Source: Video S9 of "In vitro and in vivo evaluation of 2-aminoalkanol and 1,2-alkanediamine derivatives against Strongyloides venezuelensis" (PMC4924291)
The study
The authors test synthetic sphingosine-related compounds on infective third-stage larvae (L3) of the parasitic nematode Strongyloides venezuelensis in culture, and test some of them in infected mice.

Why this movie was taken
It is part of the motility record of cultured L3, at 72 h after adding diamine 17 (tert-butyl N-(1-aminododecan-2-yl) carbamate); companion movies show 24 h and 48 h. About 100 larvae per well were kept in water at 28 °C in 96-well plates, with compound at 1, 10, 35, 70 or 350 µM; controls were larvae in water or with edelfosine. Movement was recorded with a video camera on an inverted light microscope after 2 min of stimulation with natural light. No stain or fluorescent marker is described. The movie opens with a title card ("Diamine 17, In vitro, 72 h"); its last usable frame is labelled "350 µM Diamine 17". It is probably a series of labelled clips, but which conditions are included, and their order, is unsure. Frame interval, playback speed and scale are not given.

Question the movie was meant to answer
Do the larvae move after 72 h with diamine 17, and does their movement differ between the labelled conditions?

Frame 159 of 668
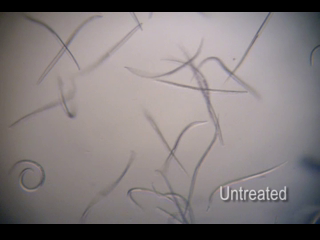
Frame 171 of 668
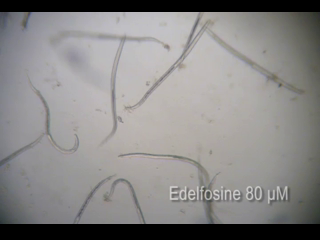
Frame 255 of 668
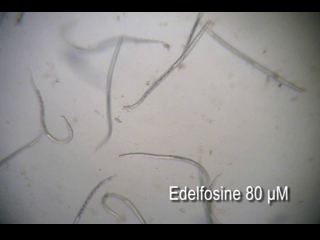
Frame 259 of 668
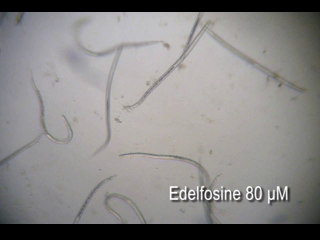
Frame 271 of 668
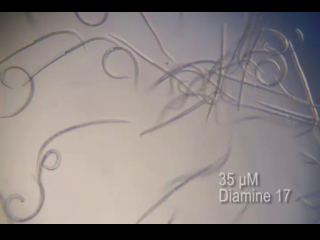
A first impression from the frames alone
The edelfosine swimmer repeats its stroke about every 56 frames, roughly twice as slowly as an untreated larva. Seen: its shape nearly repeats in pairs. The flat arch at 171 returns at 226, the drooping arch at 189 returns at 245, and the deep upward curl at 207 returns at 264. At 255 it has a shallow bowl that falls between the 189 and 207 shapes, as one slow cycle would place it. A 28-frame cycle predicts that 255 should look like 171, and it does not. The notes estimated about 26 frames for an untreated larva. Inference: this survivor keeps both muscle sides working but cycles slowly, unlike the 70 µM diamine 17 swimmer (about 28 frames). The two lipid-like drugs may therefore leave different residual motility: slowing in one, all-or-none loss in the other. The caught tip and the neighbour it drags could also add load and slow it. One larva only.

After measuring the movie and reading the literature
One drugged worm larva beats slowly
One threadworm larva left three days in the lipid drug edelfosine repeats its bending stroke about every 58 video frames, slower than the roughly 20-40 frames of the few measurable untreated larvae, but it is a single snagged animal moving together with a neighbour, so the drug cannot be named as the cause.

Infective Strongyloides larvae swim by bending to one side and then the other. The first reader thought one larva, after 72 h in 80 µM edelfosine, strokes about half as fast as an untreated larva, and that this sets edelfosine apart from diamine 17.

The tests that would blame the drug are missing or negative. Many free larvae at a known frame rate, and matched loads in water, are not available: S3, S6 and S12 reuse S9's 72 h control footage. Independent edelfosine clips at 24 and 48 h do not show the slow rhythm (0 of 2).

The slow stroke itself is real, in 1 larva of 1 clip. With its right end beside debris it passes from arch to deep curl and back. Its image returns at 58 frames and not at 26-28, its bow has 30-frame half-cycles, and the larva lying across it swings at 56. Only 1.6 cycles are recorded. Nothing suggests slowed playback. Two other edelfosine larvae in the clip gave no cycle.

The comparison is weak. Of five untreated regions at 72 h, two return clearly, at 26 and 32 frames, one weakly and two not at all; the mid-field swimmer is strongest at 40. Some untreated traces also carry lags of 54-76, mostly beside shorter ones or where larvae cross. A uniform tile test found the 58-frame case but no return in 0 of 11 untreated tiles at 72 h; untreated returns at 24 and 48 h were 22-34 frames. Two-fold is therefore an estimate from selected animals.

The contrast with diamine 17 fails. The 70 µM swimmer has no 28-frame cycle; its bends come back after 44-49 frames, then it holds a coil.

The cause is untested. Snagged larvae elsewhere return at 30-32 frames, so tethering in general need not slow a larva, but loads were not measured. Late partial poisoning with some load is the best guess (about 45%), as the dose exceeds the LC50 of 49.6 µM.

The passages read in the paper report moving or dead, not stroke rate. Graded slowing is familiar: levamisole in nematodes including a parasite L3, edelfosine in schistosomes, and 'reduced movement' scores in this species. What is left is one animal's stroke period.

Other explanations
1. Mechanical load or tether alone (about 30%). For: the tip stays by debris and the neighbour moves with it at 56 frames. Against: a hinged 48 h edelfosine larva returns at 30 and a snagged untreated larva at 32, but loads differ and were not measured.
2. Variation between individuals, or general fading at 72 h unrelated to the drug (about 20%). For: untreated strokes are irregular, some traces carry lags of 60-76, and the untreated 72 h clip has no clear return in 0 of 11 tiles. Against: the returns found in untreated larvae at 24 and 48 h are 22-34 frames, 7 of 7 tiles with a return (overlapping, few animals).
3. Playback or splice artefact (about 5%). Against: equal near-repeat rates in every clip and no jump inside frames 173-259.
4. The first reader's contrast, slowing in edelfosine but all-or-none loss in diamine 17: contradicted by 1 of 1 diamine swimmer tracked, itself slow and irregular; slow movers also remain at 350 µM.

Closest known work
Nearest: PMC2729753 (opened, passages read). Thrashing rate from the interval between similar frames; levamisole lowers it dose-dependently in C. elegans and in H. contortus L3. Same: graded drug slowing of nematode swimming, including a parasite L3, by a recurrence measure. Differs: drug, species, many free worms.
PMC4193788 (opened, passages): edelfosine reduces motor activity at 5-10 µM and kills adult Schistosoma mansoni. Same drug and partial motility loss; a flatworm, no stroke period in the passages read.
PMC12114433 (opened, passage): S. venezuelensis assay that scores healthy, slightly affected (reduced movement), affected, dead at 24-72 h. Same species and graded slowing; other compounds, no rhythm.
PMC10939432 (opened, passages): C. elegans swimming; its reference list names work on mechanical load and swimming gait (title only, not read).
Left as new: only a stroke period for one edelfosine-exposed S. venezuelensis L3.

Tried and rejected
Whole-clip pixel autocorrelation: uninformative in crowded clips. Arc-angle tracking: worked on the edelfosine larva, confused by crossing larvae in several untreated regions, where it gave long lags that are listed as adverse. Lower-left hook and bottom larva in edelfosine: no cycle. Hand-placed 24 h edelfosine regions: no clean period. Uniform tile test: finds the known 58-frame case, but finds no return in the 72 h untreated clip, so it cannot supply the same-day control. S3, S6, S12 rejected as replicates because their control footage is the same.

